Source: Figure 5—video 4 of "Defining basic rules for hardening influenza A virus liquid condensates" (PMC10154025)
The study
The authors study viral inclusions, cytosolic condensates that form in cells infected with influenza A virus. They change temperature, the amount of inclusion components, or the interactions between viral ribonucleoproteins (vRNPs), and test how the inclusions' material properties respond.

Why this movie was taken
It is part of the test of raising the level of the host protein Rab11a, one of the inclusion components. Human A549 lung cells stably overexpressing GFP-Rab11a wild type (green) were infected with PR8 virus and transfected with mCherry-NP (red, viral nucleoprotein, a proxy for vRNPs), then filmed live at about 16 h after infection. No drug is mentioned. Yellow is overlap of green and red. Single merged panel; the red box marks the region the authors highlight. The printed clock runs from 00:00:21 to 00:00:38, read here as h:min:s; the frame interval is not stated for this clip. Scale bar 10 µm. It is one of two companion clips of this condition, and it is unsure whether file and caption are correctly paired.

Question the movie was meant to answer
How do inclusions in the boxed region behave over time, in number, shape and contact with each other, when Rab11a is overexpressed?

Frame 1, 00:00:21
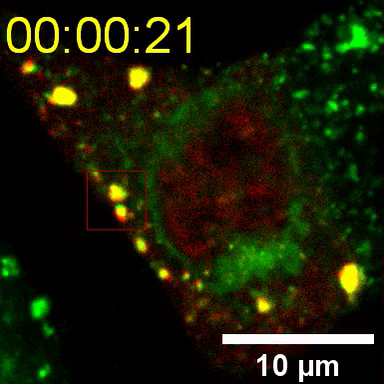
Influenza A copies its genome in the nucleus and exports it as eight kinds of vRNP, RNA segments coated with nucleoprotein (NP). In the cytosol, vRNPs bind active Rab11a on recycling-endosome-derived membranes. Earlier work shows that they gather into liquid-like inclusions near ER exit sites, thought to be where the segments meet to assemble a complete genome. Here the cell carries extra GFP-Rab11a, testing whether more of this host component changes how inclusions grow, hold their shape or fuse.

The central cell is well into infection: mCherry-NP fills the nucleus diffusely, and NP and Rab11a coincide in compact cytosolic inclusions, the largest nearly 2 µm across and lying toward the cell periphery. Smaller ones line the cell edge. Rab11a also forms a cloud beside the nucleus, probably the endocytic recycling compartment. Neighbouring cells show Rab11a puncta without detectable NP, but they may simply lack the transfected reporter.

In the box, two inclusions of about 1 µm sit side by side, touching or nearly so, yet still distinct. They could be about to fuse, or merely docked or passing. The lower one has offset Rab11a and NP, which may reflect uneven composition or movement between channel exposures.

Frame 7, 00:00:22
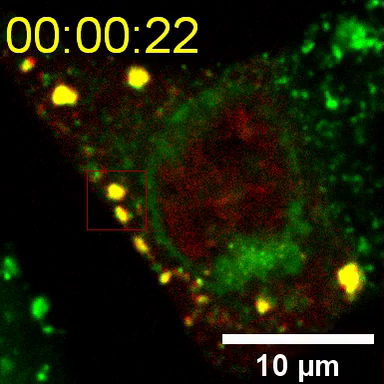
The two boxed inclusions have not merged. Their centres move from about 1.3 to 1.5 µm apart and a clear gap opens, so their first closeness now looks more like docking or passing than the start of fusion, though they could still meet again. The upper one has a smoother outline, broader across the pair's axis, and the lower one is drawn out along the cell edge. Within the lower one, NP and Rab11a now overlap well, which favours movement between channel exposures over uneven composition as the cause of the earlier offset.

Mobility tends to fall with size. The largest inclusions hold their places, although the one nearest the cell's tip changes outline, as a deformable body would, or one tilting through the focal plane. The small inclusions along the edge shift and rearrange, but a sub-micrometre one beside the perinuclear Rab11a cloud stays still, so location probably matters too. The neighbouring cell's Rab11a puncta are extensively rearranged within about a second. In A549 cells Rab11a travels mainly along microtubules (PMC6946661), so such transport probably jostles the smaller inclusions, while bulk and crowding hold back the larger ones.

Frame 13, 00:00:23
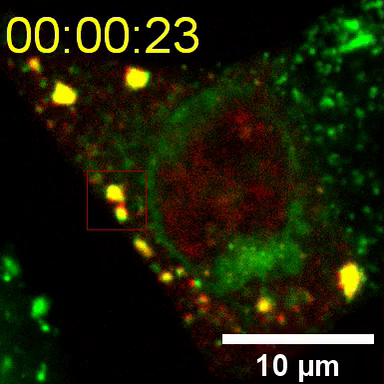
The boxed inclusions come back together without merging. Their centres return from about 1.5 to 1.3 µm apart, so the earlier separation was not a final parting. Contact is not certain: NP signal fills the narrow junction, but a gap remains in Rab11a. The NP could be a thin bridge of shared vRNPs. However, the lower inclusion's NP is displaced about 0.15 µm toward its partner while its Rab11a lies on the far side, the reverse of the offset at 00:00:21. An offset that flips direction is better explained by movement between channel exposures than by fixed internal layering. Repeated approach without coalescence suggests either jostling within a confined strip of cytoplasm or a loose tether, perhaps through Rab11a membranes; fusion is still possible.

The large inclusion nearest the cell's tip stays in place but is reshaped again, from a broad body to one with a peak on one side, consistent with a soft condensate or one rotating. A small inclusion beyond it moves about 0.4 µm, again more than its large neighbour, and the neighbouring cell's Rab11a compartments are rearranged again.

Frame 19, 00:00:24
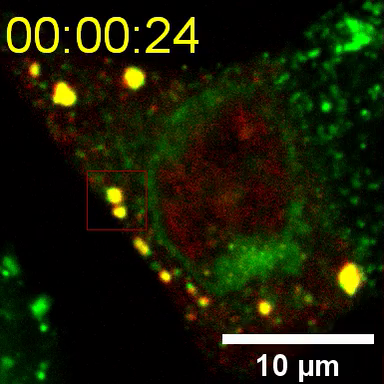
The boxed inclusions press closer but stay two bodies. Their centres draw in from about 1.3 to 1.1 µm, the closest approach so far, with both moving inward by a similar amount, and a narrow waist still marks the junction. NP and Rab11a overlap again in the lower inclusion, so the NP seen between them at 00:00:23 was more likely that inclusion's own signal, displaced by movement between exposures, than a bridge of shared vRNPs. Two liquid droplets would begin to round into one if their surfaces truly joined. The persistent waist suggests that membrane or a film of cytosol still separates them, or that merging is slow.

The second large inclusion near the cell's tip changes from a squared outline to a nearly round one without changing place, which fits surface tension rounding a soft condensate, though rotation or a focus shift could look similar. The small inclusion at the tip moves about 0.3 µm, again more mobile than its larger neighbours.

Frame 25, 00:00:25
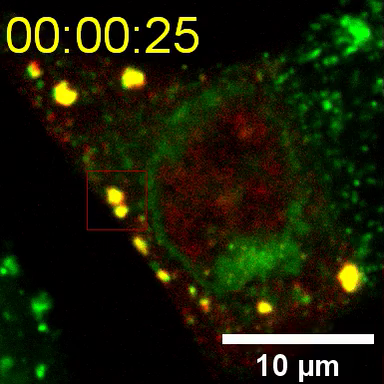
The two boxed inclusions are now in their closest contact so far, about 1.0 µm between centres compared with 1.15 µm, and still have not coalesced. The upper one bulges toward its partner, so the pair looks like a dumbbell with a pinched waist. This could be the start of a neck between two condensates or just two soft bodies pressed together, which light microscopy cannot separate at this spacing. Staying in contact for a second step favours adhesion or a slow merger over a passing collision. A low-viscosity droplet pair this small would probably round up quickly once joined.

The large inclusion nearest the tip now has a notch in its margin, and the neighbouring large one has gone from round to broader. A simple droplet relaxes toward a sphere, so the notch suggests a lobed or membrane-packed body, or active deformation. It also weakens the earlier surface-tension reading, since outlines change both ways. In the neighbouring cell, a ring-like Rab11a arrangement is replaced by scattered puncta, so its membranes remain far more mobile.

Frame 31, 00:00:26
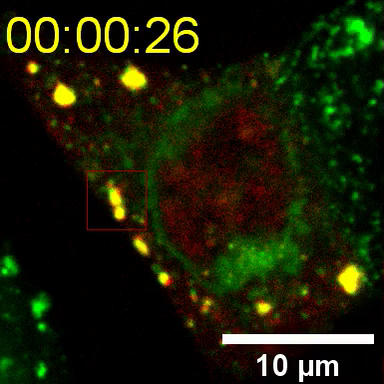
The paired inclusions stay attached but do not relax toward a single sphere; the upper one is instead drawn out along the cell edge. It narrows and lengthens away from its partner, with a faint NP-rich tail, so the pair spans roughly 2.5 µm, up from about 2.1 µm. Their centres stay about 1.0-1.1 µm apart. NP and Rab11a now both run through the junction, more strongly than before, although a shallow dip and waist remain. This could be a thin neck between the two, or blur from two bodies lined up end to end below the resolution limit. Surface tension alone would shorten a merging pair, so something probably pulls on the upper inclusion, perhaps motors acting on its Rab11a membranes, or flow squeezing it along the margin. A small inclusion joining or leaving its far end, or movement during the scan, could look similar.

The large inclusion nearest the tip loses its notch and becomes peaked, so the notch was not a fixed lobe. The neighbouring large one turns from oval to angular without moving. These reversible changes suit soft, deformable bodies, though rotation remains possible.

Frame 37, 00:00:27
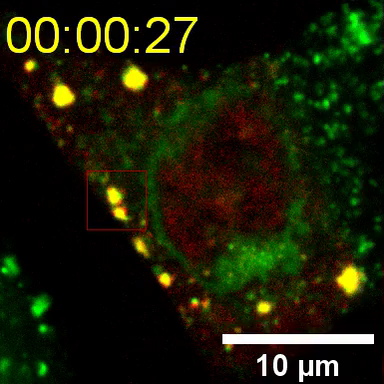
The boxed inclusions loosen their contact rather than fuse, and they swap shapes. The upper one gives up its stretch and NP-rich tail, shortening into an oval about 1.2 by 0.8 µm, while the lower one is drawn out along the cell edge, away from its partner. Their centres move from about 1.05 to 1.2 µm apart and the waist sharpens, in Rab11a more than in NP. So if a neck formed at 00:00:26, it did not last. The upper inclusion's recovery fits a soft body relaxing once a transient pull or squeeze eased, though a small neighbour leaving its far end, or movement during the scan, could look similar. Persistent pairing with a changeable gap favours docking or a loose tether over a completed neck.

The large inclusions hold their places, while the small one at the tip shifts about 0.25 µm. In the neighbouring cell, elongated Rab11a structures give way to scattered puncta, probably through vesicle traffic; tubules breaking up cannot be distinguished from new membranes entering focus.

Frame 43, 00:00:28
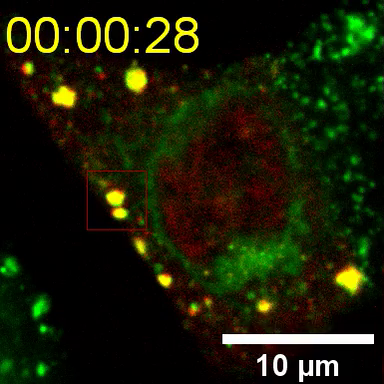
The boxed inclusions press back together and deform against each other, yet still do not coalesce. Their centres return from about 1.2 to 1.0 µm apart and the pair shortens from about 2.4 to 2.0 µm. The lower inclusion gives up its stretch along the cell edge, and both are now broader across the pair's axis. A thin dark seam remains between them although they are as close as at 00:00:25, so the pinched waist seen then was probably not a growing neck. Soft bodies squeezed together while membrane or a cytosolic film keeps them apart would look like this, though the seam is near the resolution limit and slow fusion remains possible.

The large inclusion nearest the tip becomes lobed again while its large neighbour rounds up, so shape fluctuates independently in each inclusion. The small tip inclusion shifts about 0.2 µm, and the neighbouring cell's Rab11a puncta are rearranged again.

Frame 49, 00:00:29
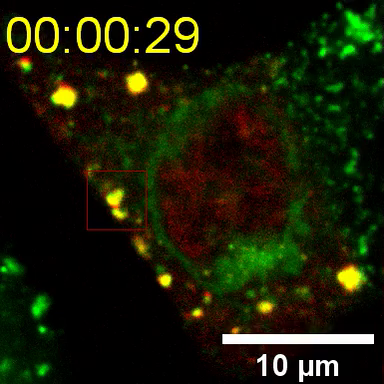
The boxed inclusions stay docked without coalescing, their centres still about 1.0 µm apart, but both lose their compact outlines. The upper one becomes notched and two-lobed, while the lower one thins into an irregular, curved body. Merging droplets would be expected to get smoother, so this looks more like clustered vRNP-coated membranes being pulled or rearranged. Signal also weakens here and in the next inclusion along the edge, so a local tilt or focus shift may contribute; material loss cannot be inferred. The dark seam is now occupied by an NP-rich spot with little Rab11a. It could be vRNPs linking the pair, but as at 00:00:23, movement between exposures could also produce it.

The large inclusion nearest the tip gains an NP-rich cap, with the same ambiguity, while the one on the opposite side of the nucleus becomes less pointed. The small tip inclusion moves about 0.3 µm. The neighbouring cell's Rab11a puncta give way partly to short, elongated structures, consistent with continuing membrane traffic.

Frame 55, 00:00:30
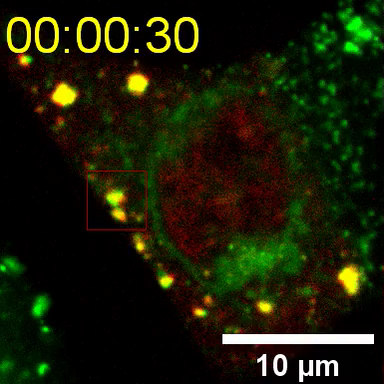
The boxed inclusions stay docked as two bodies and recover compact outlines, so the irregular shapes of 00:00:29 were transient rather than a step toward merging or breaking up. The upper one loses its notch and becomes broad across the pair's axis, the lower one thickens into an oval, and their centres remain about 1.1 µm apart. The junction has reversed its composition: NP now dips between them, whereas Rab11a partly fills the space that was NP-rich a step earlier. That argues against a stable vRNP bridge. NP is also offset toward the nucleus in the upper inclusion but in other directions in other small ones, so individual movement between exposures explains this better than a fixed channel shift.

The large inclusion nearest the tip loses its NP cap, while the one across the nucleus extends a blunt lobe without relocating; deformation, rotation or a small arriving inclusion could each do this. In the neighbouring cell, the short, elongated Rab11a structures give way to puncta again, consistent with rapid membrane traffic.

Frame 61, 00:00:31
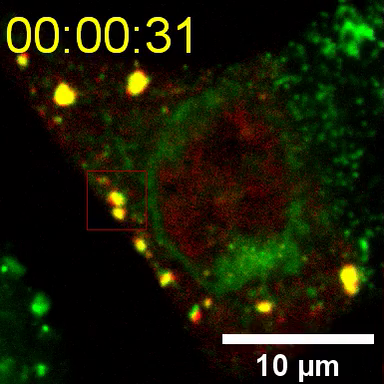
The boxed inclusions press together again and both round up, yet remain two bodies. Their centres draw in from about 1.15 to 1.0 µm, and each becomes compact with NP and Rab11a largely overlapping, while a narrow waist persists. Each rounding separately while touching suggests that whatever cohesion restores their shape acts within each inclusion but has not joined their surfaces, as expected if membrane or a cytosolic film keeps them apart. A small, dim inclusion is now distinct along the edge about 1.5 µm beyond the upper one; it may have moved in, come into focus or been shed, which this interval cannot tell apart.

The next inclusion along the edge also compacts, and the large one across the nucleus draws its blunt lobe into a smoother oval, so that lobe was not a lasting addition. Farther along the edge, a small inclusion shows NP and Rab11a side by side, most simply explained by movement between exposures. In the neighbouring cell, a short Rab11a tubule or row of vesicles appears among rearranged puncta.

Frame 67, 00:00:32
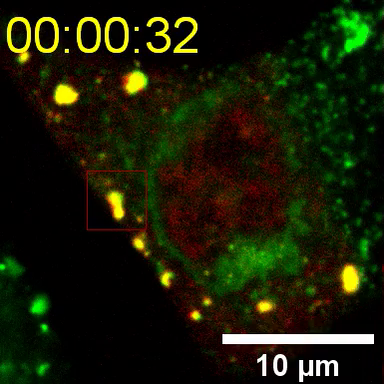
The boxed inclusions now look joined: NP and Rab11a run together without a seam through the junction, forming one body about 1.9 µm long with a shallow waist. This is the strongest sign of coalescence so far. Because both markers fill the junction, it is more convincing than the NP-rich spots of 00:00:23 and 00:00:29, which movement between exposures could explain. It also goes beyond 00:00:26, when both markers bridged the pair but still dipped there, and the bridge was lost a step later. That precedent calls for caution: the body has not rounded, so this may be an early or slow fusion neck, or two soft bodies overlapping below the resolution limit. Whether it rounds up or splits again will help decide. The dim inclusion beyond the upper one fades, with no visible sign that it joined the pair.

Farther along the edge, the small inclusion with side-by-side markers now shows them overlapping, supporting movement between exposures. Its neighbour becomes crescent-shaped, and the large inclusion nearest the tip turns its peak toward the nucleus without relocating, by deformation or rotation. A Rab11a cluster in the neighbouring cell becomes more compact.

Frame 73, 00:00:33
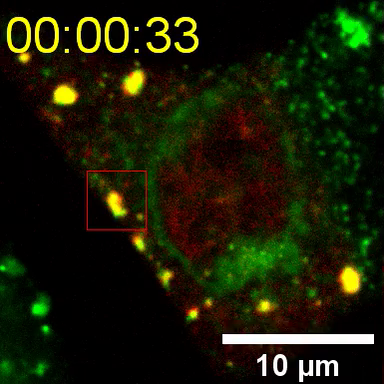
The boxed pair stays joined for a second step and becomes more compact, as a slow fusion would. The body shortens from about 1.9 to 1.8 µm and its waist largely fills in, leaving a tapered oval with no seam. This strengthens the case for coalescence, but the body is not yet round, and two soft inclusions overlapping below the resolution limit could still look like this. Its lower end is now Rab11a-rich with less NP, so mixing may be incomplete. However, other small inclusions along the edge also show offset markers, so movement between exposures is as likely.

The crescent-shaped inclusion farther along the edge becomes irregular and dimmer, by rearrangement or by leaving focus. The large one across the nucleus broadens from its narrow oval, while the one nearest the nucleus on the tip side lengthens into a tilted oval; both keep their places. In the neighbouring cell, curved Rab11a structures give way to puncta, consistent with continuing membrane traffic.

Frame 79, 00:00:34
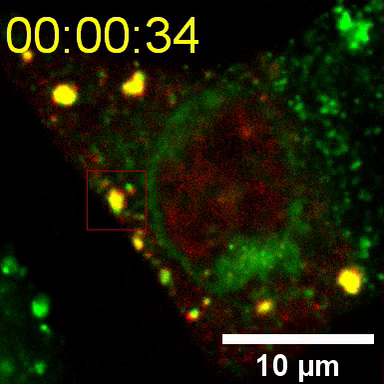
The joined inclusions stay together for a third step and contract again, which favours slow coalescence over brief docking. The boxed body shortens from about 1.8 to 1.6 µm and becomes a compact oval about 1.1 µm wide, with no seam or clear waist. The contraction is one-sided: the lower end retreats about 0.3 µm while the upper end stays put. The upper inclusion drawing in its smaller partner would do this, but so would the lower inclusion leaving focus, especially as the body's total NP and Rab11a signal also falls by roughly a tenth. A faint NP trace remains where the lower end lay. NP and Rab11a overlap along most of the body, and the Rab11a-rich lower end is reduced, so that offset was not a lasting sign of incomplete mixing.

A small body with Rab11a and NP side by side appears just over 1 µm away, toward the nucleus. It may have arrived, been shed or entered focus; no connection to the joined body is visible.

The large tip-side inclusion closer to the nucleus changes from oval to notched and two-lobed, showing that even a single persistent inclusion does not stay smoothly rounded. In the neighbouring cell, the compact Rab11a cluster loosens into lobes.

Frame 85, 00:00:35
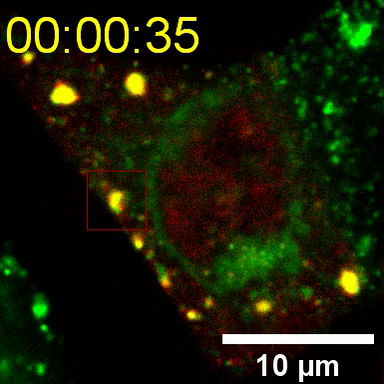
The joined inclusions stay together for a fourth step, strengthening the case for slow coalescence, but they still do not settle into a sphere. The boxed body shortens slightly further, from about 1.65 to 1.5 µm, with no seam across it. Its side facing the nucleus is now indented, with some NP-rich signal there. A remnant of the old junction, local membrane packing or movement during the scan could each produce this.

The small body toward the nucleus is no longer visible. It may have left focus, moved away or joined the larger body, but no contact was caught.

The large tip-side inclusion closer to the nucleus loses its notch and becomes a smooth oval, so its two lobes were not lasting separate bodies. Its neighbour nearest the tip changes oppositely, from oval to peaked, again showing independent shape fluctuations by deformation or rotation. Farther along the edge, one small inclusion stretches with offset markers while another regains overlap, consistent with movement between exposures.

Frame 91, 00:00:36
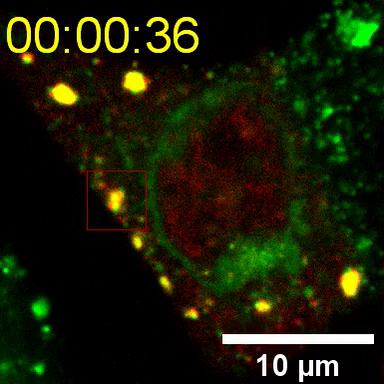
The joined inclusions hold together for a fifth step, but contraction has stalled: the boxed body stays about 1.5 µm long and 1.1 µm wide, with no returning gap. Once joined, low-viscosity droplets should keep rounding, so the remaining unevenness suggests slow internal rearrangement, perhaps limited by packed Rab11a membranes, or active forces on a soft body. Its NP-rich patch shifts from the nuclear side toward the cell edge, so the earlier patch was not a stable remnant of the junction; movement between exposures is the simpler cause. NP brightens slightly while Rab11a does not change, so nothing here shows a loss of material.

A small, dim body with NP and Rab11a side by side now lies about 1.5 µm from the joined body, beyond its retreating lower end. It could be a fragment left behind by the lower inclusion or an unrelated one passing along the edge. A small NP-rich spot is clearer about 1.4 µm away on the opposite side, toward the tip, also separate.

The large inclusion nearest the tip loses its peak and becomes a tilted oval in place. The stretched edge inclusion regains overlapping markers but stays elongated, while the neighbouring cell's Rab11a clusters rearrange again.

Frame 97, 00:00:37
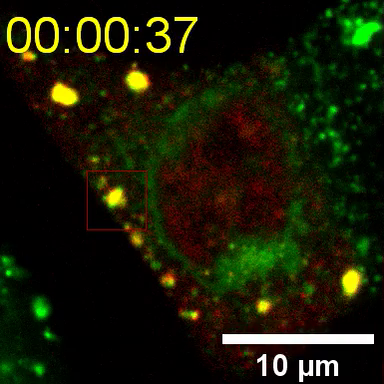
The joined inclusions stay together for a sixth step and become more compact, so the stall at 00:00:36 was a pause rather than an end to reshaping. The boxed body's bright core is now about 1.3 µm across, with NP and Rab11a overlapping through most of it and no seam. Its slight elongation now runs across the former line between the pair, more easily explained by rotation or pushing on a soft body than by surface tension alone. The lower end retreats a further 0.3-0.4 µm, so the body now lies where the upper inclusion used to be. This favours a lasting merger in which the smaller partner was drawn in, although the second inclusion leaving focus remains possible.

The dim body beyond the lower end now shows NP and Rab11a together and lies farther off, about 2.1 µm away, near the next inclusion along the edge. A shed fragment moving off or an unrelated inclusion would both fit. The small spot toward the tip stays separate, about 1.4 µm away, and now shows Rab11a as well as NP. Farther along the edge, one inclusion dims while two others regain offset markers, so small-inclusion movement continues. The large ones hold their places, the one nearest the tip gaining a shoulder.

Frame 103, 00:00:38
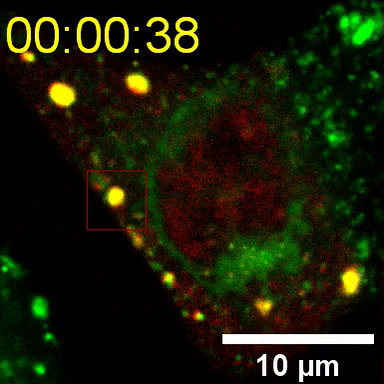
The boxed inclusions now look like the end of a slow fusion: a single, smooth, nearly round body, about 1.2 by 1.3 µm, without seam, notch or waist. Its size cannot settle the matter. It is about 0.1 µm wider than the upper inclusion was alone, but no wider than pooling with the smaller lower one predicts, and blur and saturated signal limit the comparison. Its place matters too: since joining, the lower end has withdrawn about 0.9 µm while the upper end has moved only about 0.2 µm, so the body sits where the upper inclusion lay rather than between the two. The larger partner may have drawn in the smaller, or the whole body drifted along the edge, but the second inclusion leaving focus is not excluded.

On the printed clock, rounding took about six seconds after joining, which followed about eight seconds of repeated contact and one short-lived bridge. Getting the surfaces to join lastingly therefore seems to have been a slow step, perhaps because membranes had to rearrange, and relaxation was then sluggish but liquid-like. If this is fusion, extra Rab11a does not abolish it, but without a control this clip cannot show whether it changes the rate.

The dim neighbour toward the tip becomes more diffuse and stays separate, about 1.3 µm away. The large inclusion nearest the tip loses its shoulder and becomes a smooth oval, while a smaller one near the perinuclear Rab11a cloud becomes three-cornered, so shapes still fluctuate independently.

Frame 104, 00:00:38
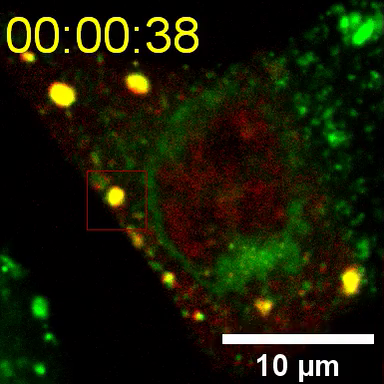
No new biology can be read from this interval. The clock still reads 00:00:38, and even the neighbouring cell's Rab11a puncta, which rearranged at almost every earlier step, are unchanged. This is almost certainly the same time point repeated, so the joined body's unchanged round shape is not further evidence that it is stable.

The clip therefore ends with one nearly round inclusion where two had been docked, its NP and Rab11a overlapping. The most likely account remains delayed joining followed by slow, liquid-like relaxation in a cell with extra Rab11a. Completion is not proven: the smooth, round outline is seen at only one time point, and outlines of single inclusions fluctuated throughout. Later time points would be needed to show that the merger lasts, and a control to show whether extra Rab11a alters its pace.

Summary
Influenza A vRNPs bind active Rab11a on recycling-endosome-derived membranes and, as earlier work shows, gather into liquid-like cytosolic inclusions, probably where genome segments meet. Electron tomography shows such inclusions as clusters of vesicles beside the ER (PMC10695400). In this cell with extra GFP-Rab11a, NP and Rab11a coincide in a few large, nearly stationary inclusions and smaller ones, mostly more mobile, along the cell edge. From 00:00:21 to 00:00:31, two unequal boxed inclusions, the upper about 1.1 µm and the lower about 0.9 µm across, separate briefly, touch repeatedly and deform without lasting merger; their centres stay about 1.0-1.5 µm apart. At 00:00:26 both markers bridge them for one step. At 00:00:32 NP and Rab11a run through the junction without a dip. The joined body then shortens from about 1.9 to 1.5 µm by 00:00:35, almost entirely by withdrawal of its lower end, stalls, and is nearly round, about 1.25 µm across, at 00:00:38, where the upper inclusion had been. The likeliest account is delayed joining followed by slow, liquid-like relaxation. Meanwhile the large inclusions keep their places but fluctuate in outline, while Rab11a puncta in a neighbouring cell without detectable NP rearrange at nearly every step.

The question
The movie answers partly. In the box, two inclusions become one: they are distinct at 00:00:21, 00:00:27 and 00:00:30, seamless from 00:00:32, compact but uneven at 00:00:35 and nearly round at 00:00:38. Contact is prolonged and changeable before joining, and both inclusions stretch and recover shape. Fusion is the best reading, but it rests on the seamless junction and steady contraction rather than on size: the final body is only about 0.1 µm wider than the upper inclusion alone. In a single optical view, the lower inclusion leaving focus is not excluded, a small dim body seen beyond its old position may be a fragment of it, and the round outline is seen at only one time point. In the companion clip of this condition the boxed inclusion instead splits into two irregular bodies, so both outcomes occur with extra Rab11a. One event of each kind cannot show whether extra Rab11a changes fusion frequency or speed.

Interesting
1. About eight seconds of repeated contact, including a bridge that was lost, precede lasting joining. Membrane or a cytosolic film may delay surface contact, making joining a slow step separate from relaxation. Confidence: moderate for the delay, low for the cause. Test: fast volumetric imaging of many pairs at different Rab11a levels, plus correlative electron microscopy of docked pairs.

2. Persistent inclusions do not stay round; they gain and lose peaks, notches and lobes. Motors pulling on Rab11a membranes could deform soft bodies, and earlier work found that nocodazole, but not latrunculin A, greatly reduces fusion and fission (PMC6456594). Rotation, focus shifts and movement during scanning could also contribute. Confidence: moderate for the fluctuation, low for active forces. Test: fast 3D imaging with acute microtubule, actin or motor inhibition.

3. Rab11a puncta in the neighbouring cell, without detectable NP, rearrange much more than the large inclusions do. Infection is known to slow Rab11a and increase its arrest (PMC6946661), so condensation with vRNPs may hold back these membranes, or size alone may explain it. Confidence: low, because that cell's infection status is unknown. Test: track size-matched Rab11a structures in cells stained for endogenous NP, with and without infection.

